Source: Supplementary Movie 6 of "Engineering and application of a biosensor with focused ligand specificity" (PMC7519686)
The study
The authors work with LysG, a transcriptional regulator of Corynebacterium glutamicum that detects the basic amino acids L-lysine, L-histidine and L-arginine. They study its structure, change residues in its ligand pocket, and compare sensors carrying the original or the changed regulator.

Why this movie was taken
It is one of eight single-cell movies. The title card gives the strain: C. glutamicum ATCC 13032 ΔlysEG (chromosomal lysE and lysG deleted) with pSenLys, the original sensor with wild-type LysG. Active LysG switches on EYFP (shown yellow), overlaid on phase contrast (grey). Cells grow as a monolayer in a chamber about 50 × 50 µm and 1 µm high, fed by side channels. After growth in plain CGXII glucose medium, the medium is switched to one with 3 mM of a dipeptide. Which dipeptide was used here is not certain (His-Ala, Lys-Ala, Arg-Ala or Ala-Ala), nor is the switch time. Images were taken every 10 min; the clock reads 38.6 h at the end. Scale bar 10 µm.

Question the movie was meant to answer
How do growth and EYFP signal of individual sensor cells behave over time with the supplied dipeptide, and how alike are the cells?

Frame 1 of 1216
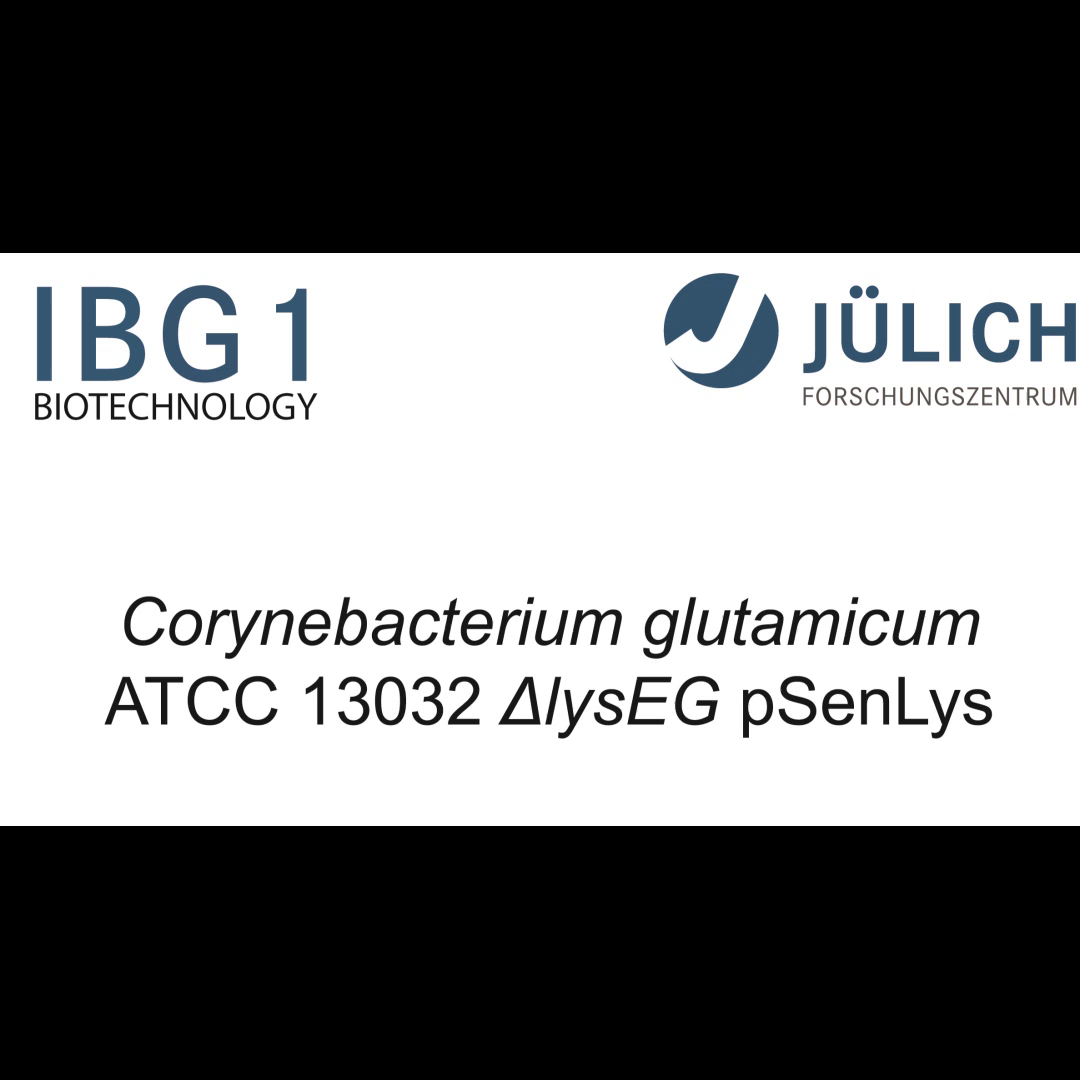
The system is a *Corynebacterium glutamicum* sensor strain that turns its internal level of basic amino acids into EYFP. In the wild type, LysG, a LysR-type regulator, binds L-lysine, L-arginine or L-histidine and activates *lysE*. LysE then exports lysine and arginine, relieving an overload that can arise when cells take up peptides and hydrolyse them faster than they can use the products. Here the chromosomal *lysE* and *lysG* are deleted, so the cells lack this relief valve, and pSenLys supplies wild-type LysG to drive *eyfp* from its target promoter.

The experiment will feed a dipeptide to growing cells. If peptidases release a basic amino acid inside them, LysG should switch on EYFP; Ala-Ala would instead serve as a control without a LysG ligand. EYFP is generally stable, so each cell's brightness should reflect synthesis against dilution by growth and division. Without LysE, accumulated lysine or arginine could also slow growth, as earlier work with lysine-containing peptides in *lysE* mutants showed, so growth and signal need to be read together, cell by cell.

The cells' present state cannot be read: this frame is a title card confirming only the strain, ΔlysEG pSenLys, so starting growth and basal EYFP remain unknown.

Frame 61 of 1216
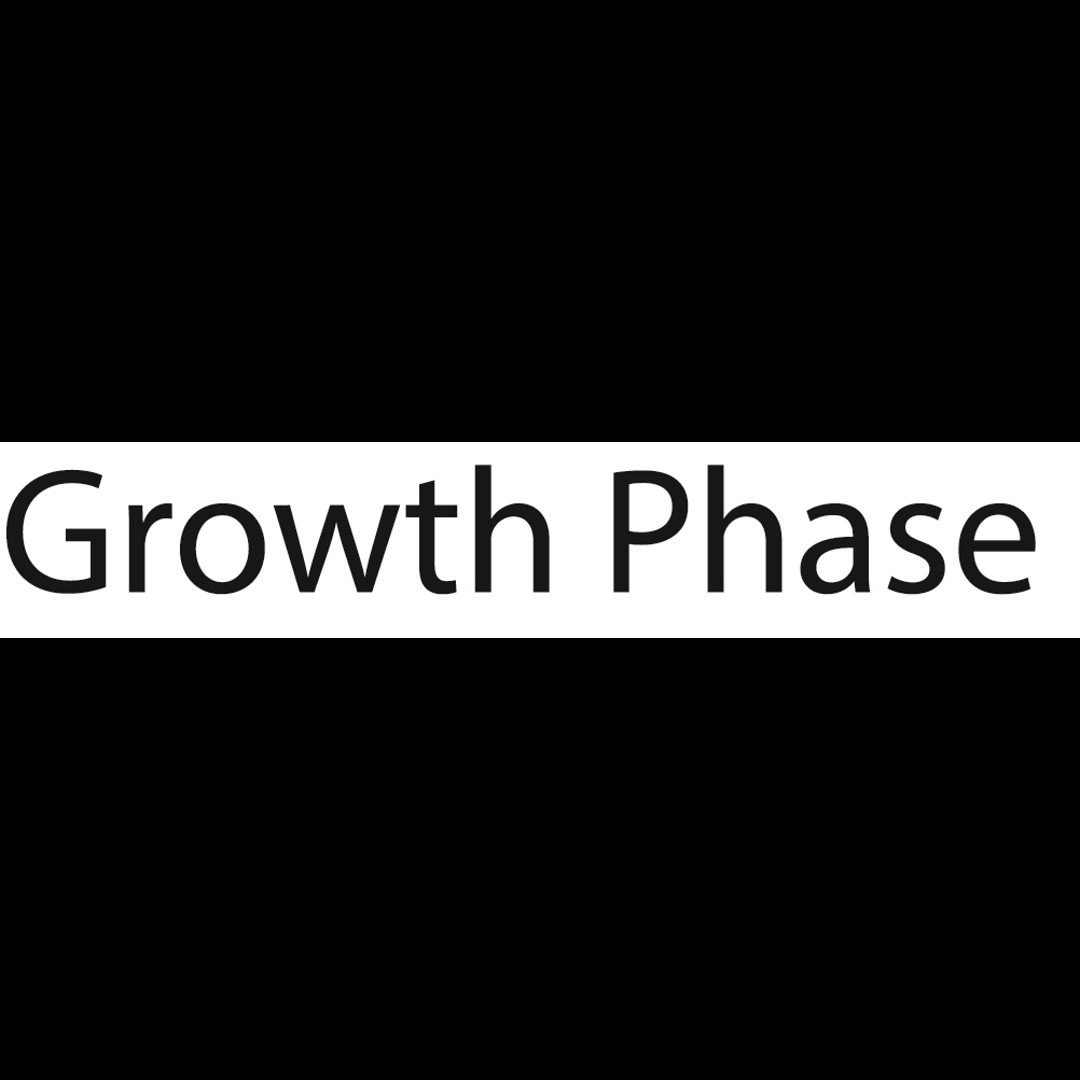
The cells are about to be seen in their baseline state: this card announces the growth phase, which by the experimental design is growth in CGXII glucose medium without dipeptide. No cells are visible yet, so neither growth nor EYFP can be judged.

In this phase the cells must make all their lysine, arginine and histidine from glucose and ammonium. In wild-type *C. glutamicum*, feedback inhibition of aspartate kinase by lysine plus threonine, and similar control of the arginine and histidine pathways, keeps these pools low. LysG should therefore be mostly without ligand and *eyfp* near its basal level, while division dilutes any EYFP carried over from the preculture. Losing LysE should cost little here, because there is no peptide-derived overload to export. If cells nevertheless glow or grow slowly before the switch, that would point to leaky expression, carry-over or a stressed cell rather than to the dipeptide.

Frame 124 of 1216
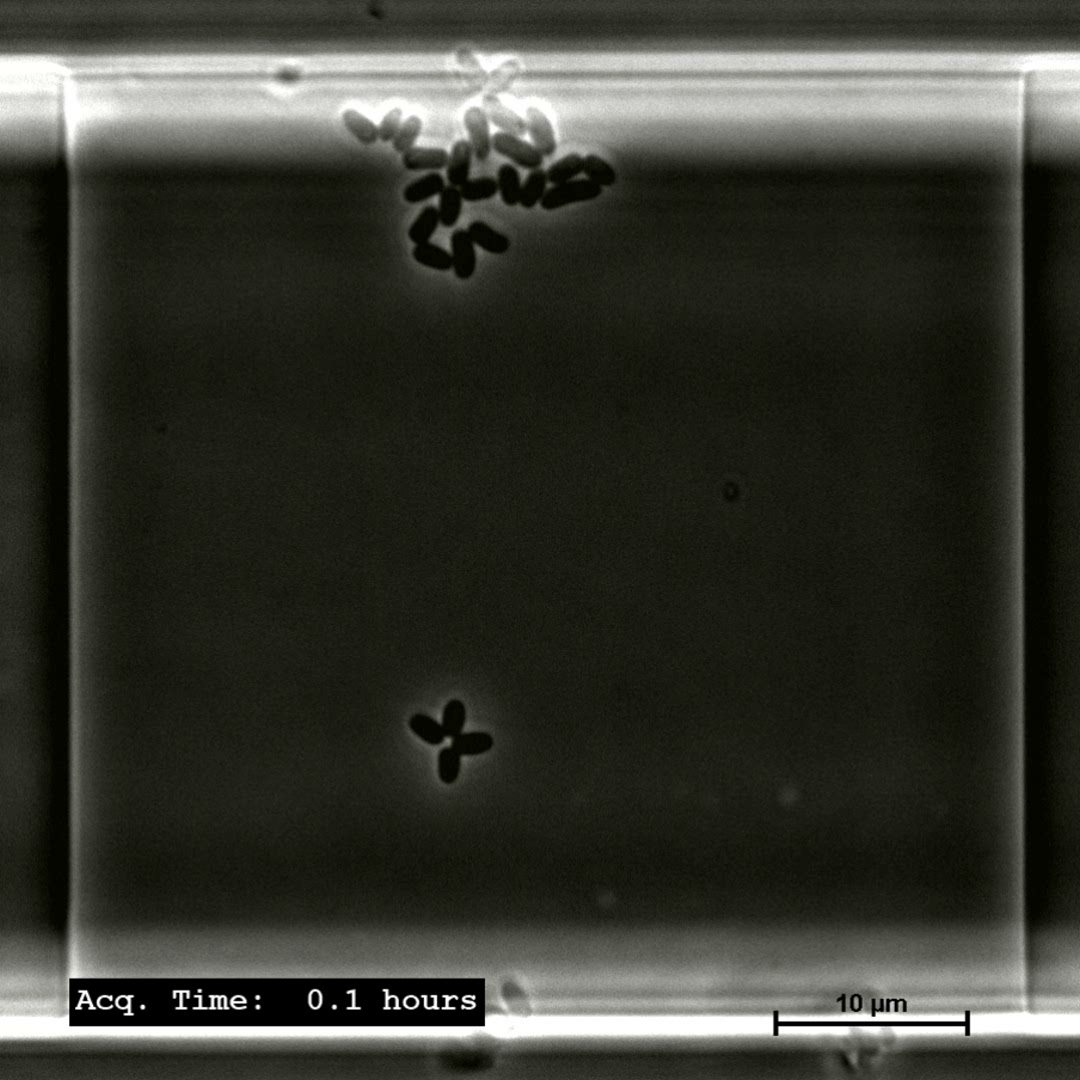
The sensor cells begin the growth phase with no visible EYFP, as expected if basic amino acid pools are low and wild-type LysG is largely without ligand. At 0.1 h, about two dozen cells lie near one side-channel opening and four more sit apart, all dark in phase contrast. This gives the low baseline missing from the title cards and argues against strong carry-over or leaky expression, though weak basal signal could fall below the display threshold.

The cells are short rods, mostly around 2 µm long, many meeting at angles in V-shapes. In *C. glutamicum*, this comes from snapping division: the outer wall layer tears on one side, leaving sisters hinged on the other. The four-cell cross is probably the product of two divisions of one founder, so it offers a simple lineage to follow. A few longer cells may be nearing division, but growth rate cannot be judged from one time point.

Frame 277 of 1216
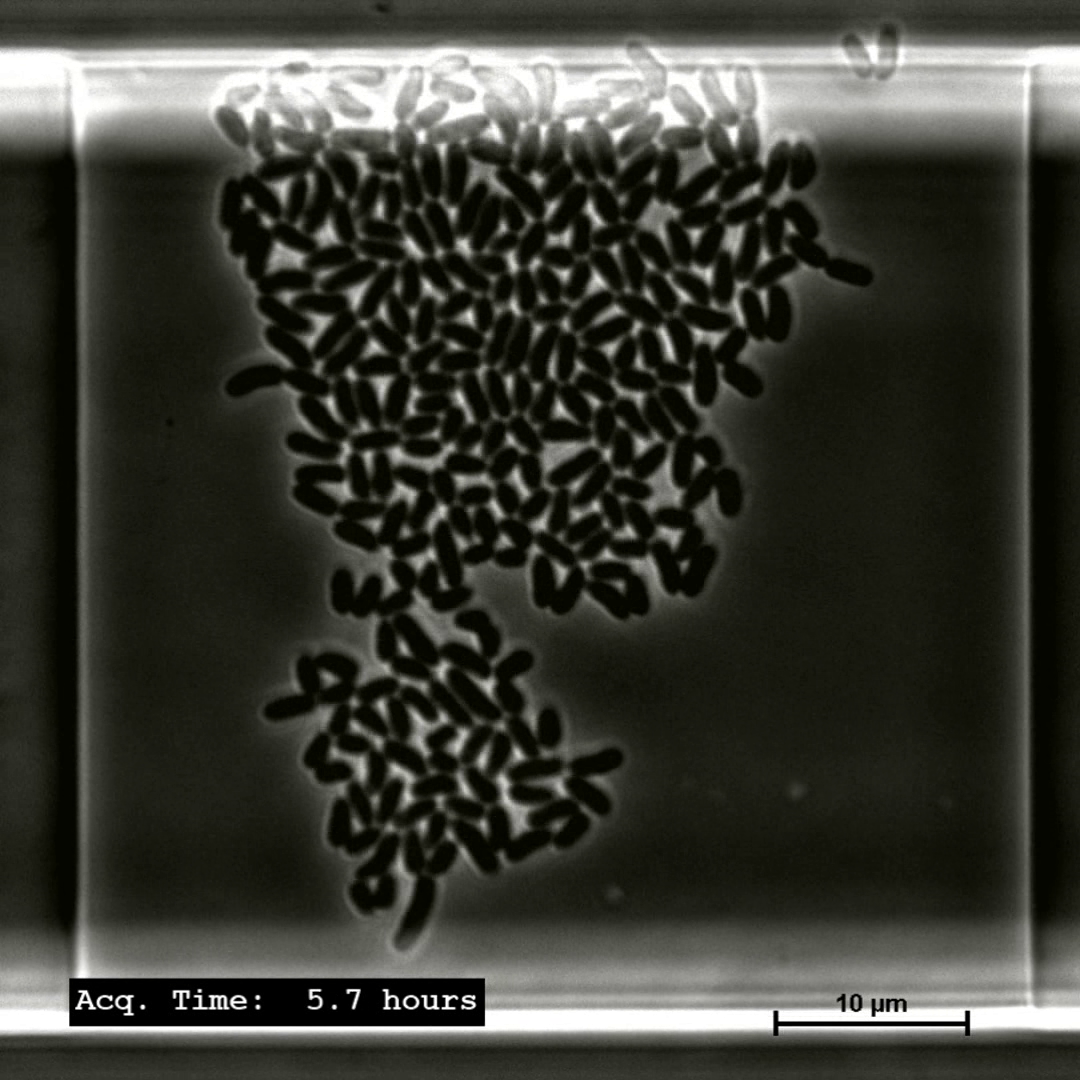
The cells are growing exponentially on glucose and ammonium while the sensor stays off. The isolated four-cell lineage shows this most cleanly: it has 8 cells at 1.7 h and roughly 60 by 5.7 h. That is nearly four doublings, or one about every 1.4 h, so losing LysE has no obvious cost here. The group by the side channel grows to roughly 200 cells, but its count underestimates growth because some cells at the opening probably leave with the flow.

No cell shows visible EYFP despite the new synthesis. Four doublings would dilute any stable inherited EYFP about 15-fold, so the continued darkness points to little *eyfp* transcription, with basic amino acids probably used for protein about as fast as they are made. Cells inside the packed monolayer look as healthy as those at its edge, arguing against nutrient limitation. Sisters still hinge into V-shapes, pushing the colony outward until the two groups almost meet. The medium was probably still dipeptide-free.

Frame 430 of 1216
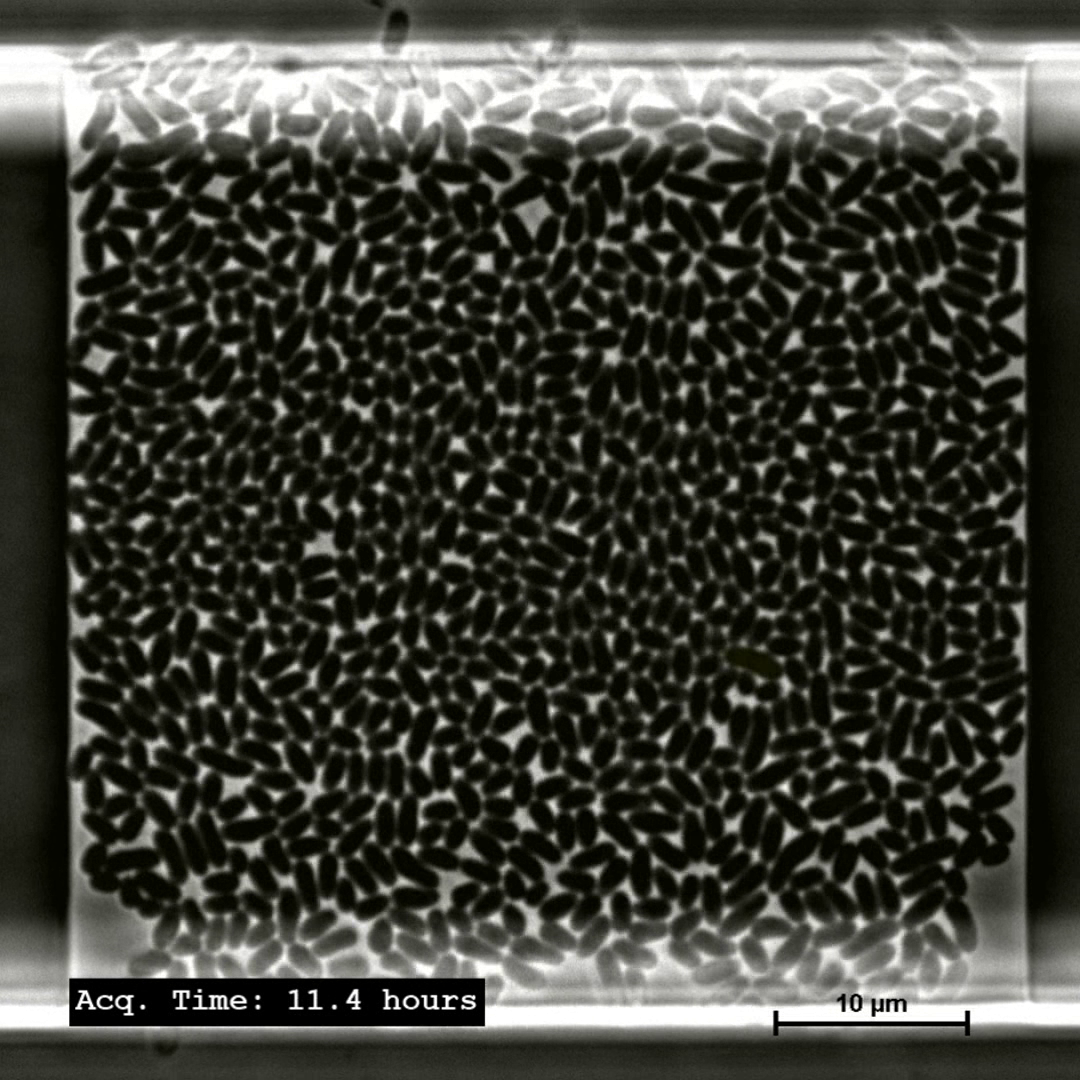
The population fills its chamber by about 9.4 h, then becomes a crowded monolayer in which further growth probably pushes cells out into both side channels, so cell number no longer reports growth rate. Cells across the interior band are now clearly shorter and rounder than the rods near the openings. The even morphology that argued against nutrient limitation at 5.7 h therefore no longer holds: upstream cells probably consume a nutrient before it diffuses inward, slowing growth in the middle, although compression could contribute.

Nearly all cells still lack visible EYFP, giving no sign of a dipeptide response. The exception is one unusually long interior cell, faintly fluorescent since about 8.4 h. It seems to stay a single cell for three hours, in which neighbours at the early rate would have divided twice. It has probably stopped dividing, so basal EYFP is not diluted, or unused amino acids accumulate and activate LysG. Stress or autofluorescence could also explain it.

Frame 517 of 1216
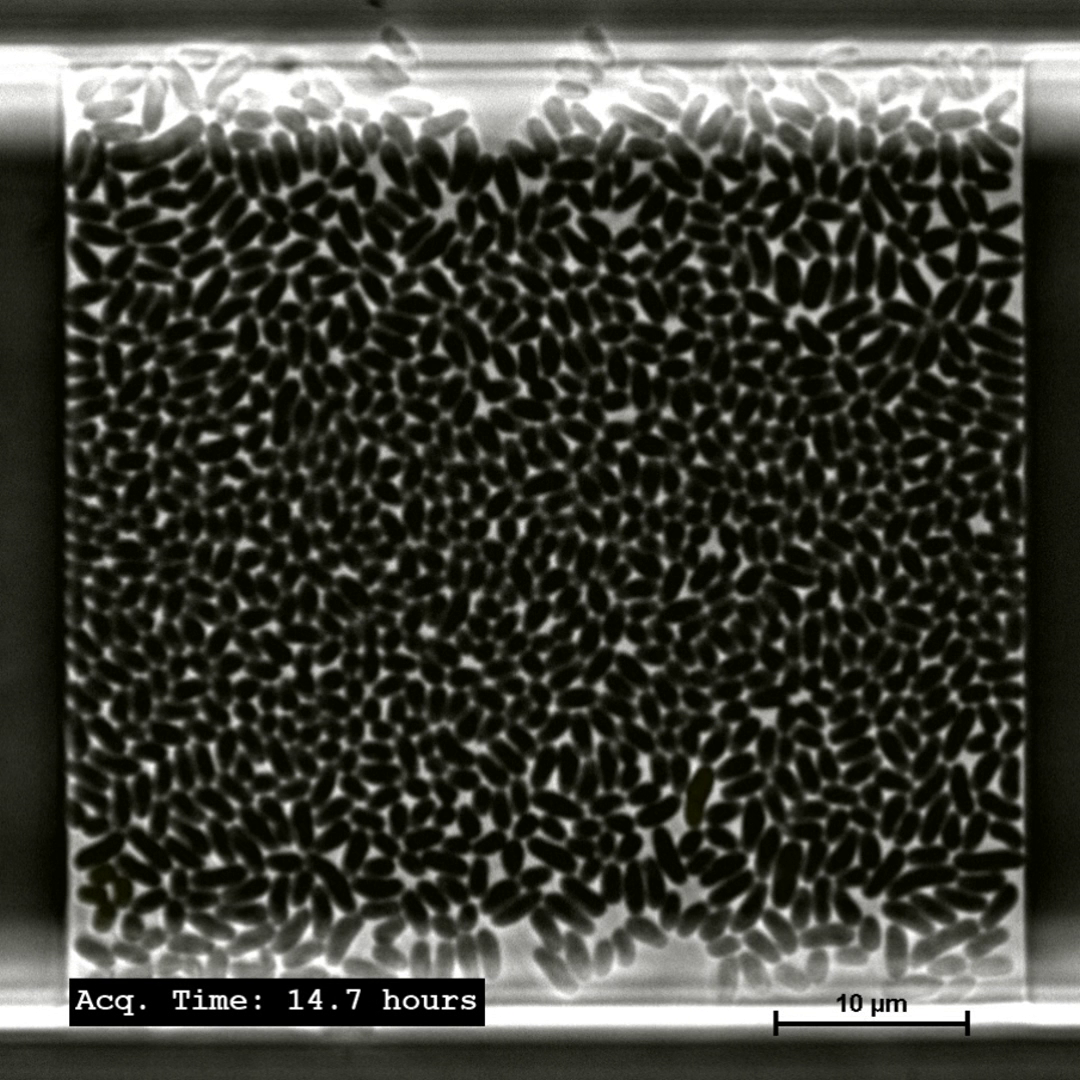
The crowded monolayer keeps growing and shedding cells, and the sensor remains off in almost all of them. The long fluorescent cell works as a tracer: it barely moves until 14.1 h, then shifts about 5-6 µm toward a side channel by 14.7 h. Growth pressure is therefore probably released in bursts, as jammed neighbours give way and cells near the opening wash out. Interior cells stay shorter than those near the channels, which still fits nutrient depletion.

The long cell still shows no division after more than six hours of visible fluorescence, strengthening the case for a division block. It is only slightly brighter at most, so activation is not strong.

By 14.7 h a few touching cells in one corner beside a channel also glow faintly. They may be a single lineage that inherited a higher EYFP level or an altered amino acid pool. Fresh dipeptide should reach many well-fed edge cells at once, and their neighbours stay dark, so this looks like cell-to-cell variation rather than a general response.

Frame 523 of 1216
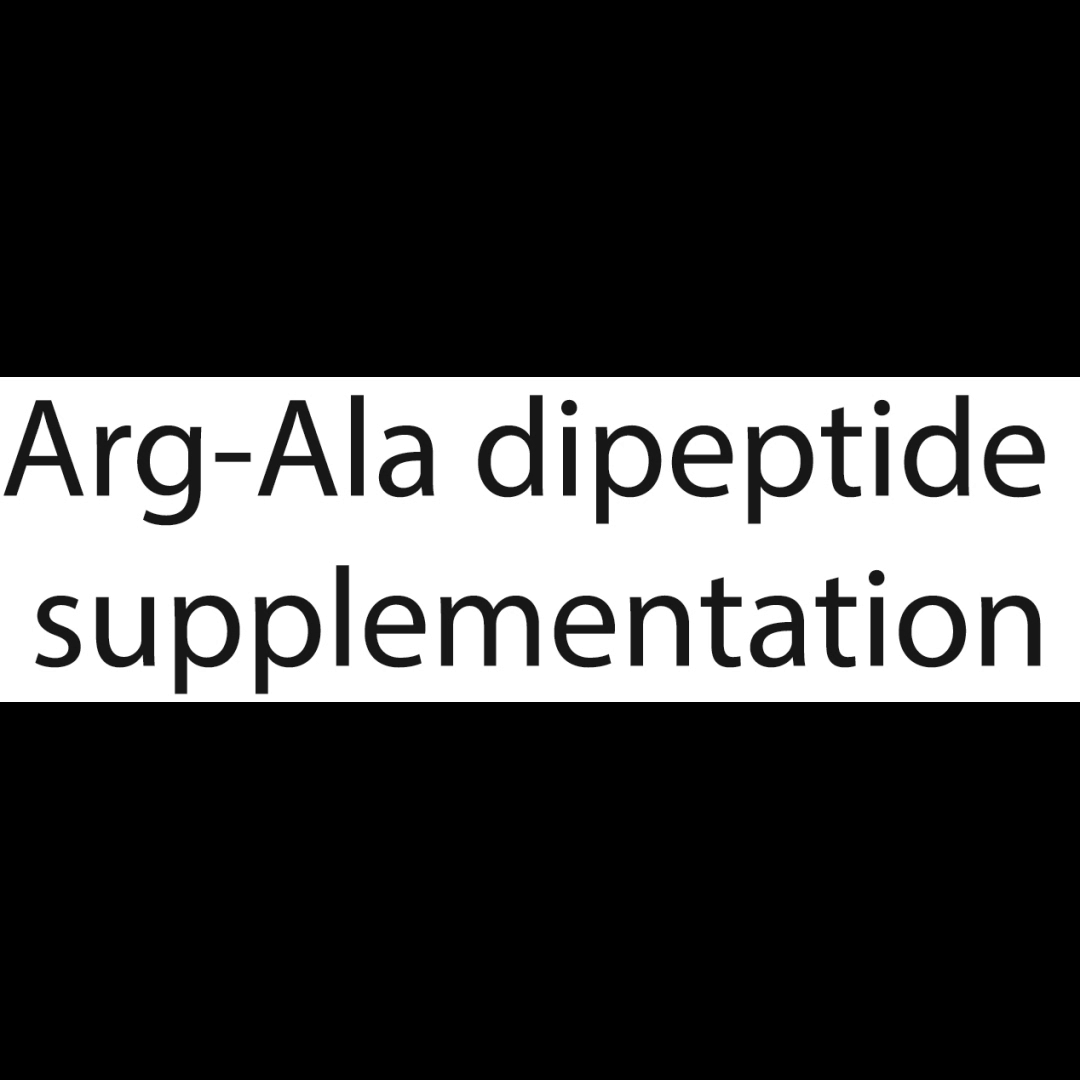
The system is about to be challenged with Arg-Ala, which settles the ligand: any dipeptide response from LysG should be to arginine. The card shows no cells, so no response can be judged yet. Its placement puts the switch close to 14.7 h, making the earlier faint cells probably pre-existing variants rather than responders.

Cells should import Arg-Ala and split it with peptidases. Alanine can enter central metabolism, but *C. glutamicum* is thought to degrade arginine poorly, and without LysE these cells lack its main exporter. Feedback control can stop arginine synthesis but not peptide influx, so arginine should accumulate until LysG activates *eyfp*.

EYFP must be made and mature, so a delay of tens of minutes is likely. If dipeptide supply limits the response, cells near the channels should light up before the interior; if dilution matters more, slow-growing interior cells could become brighter. Arginine overload may also slow growth.

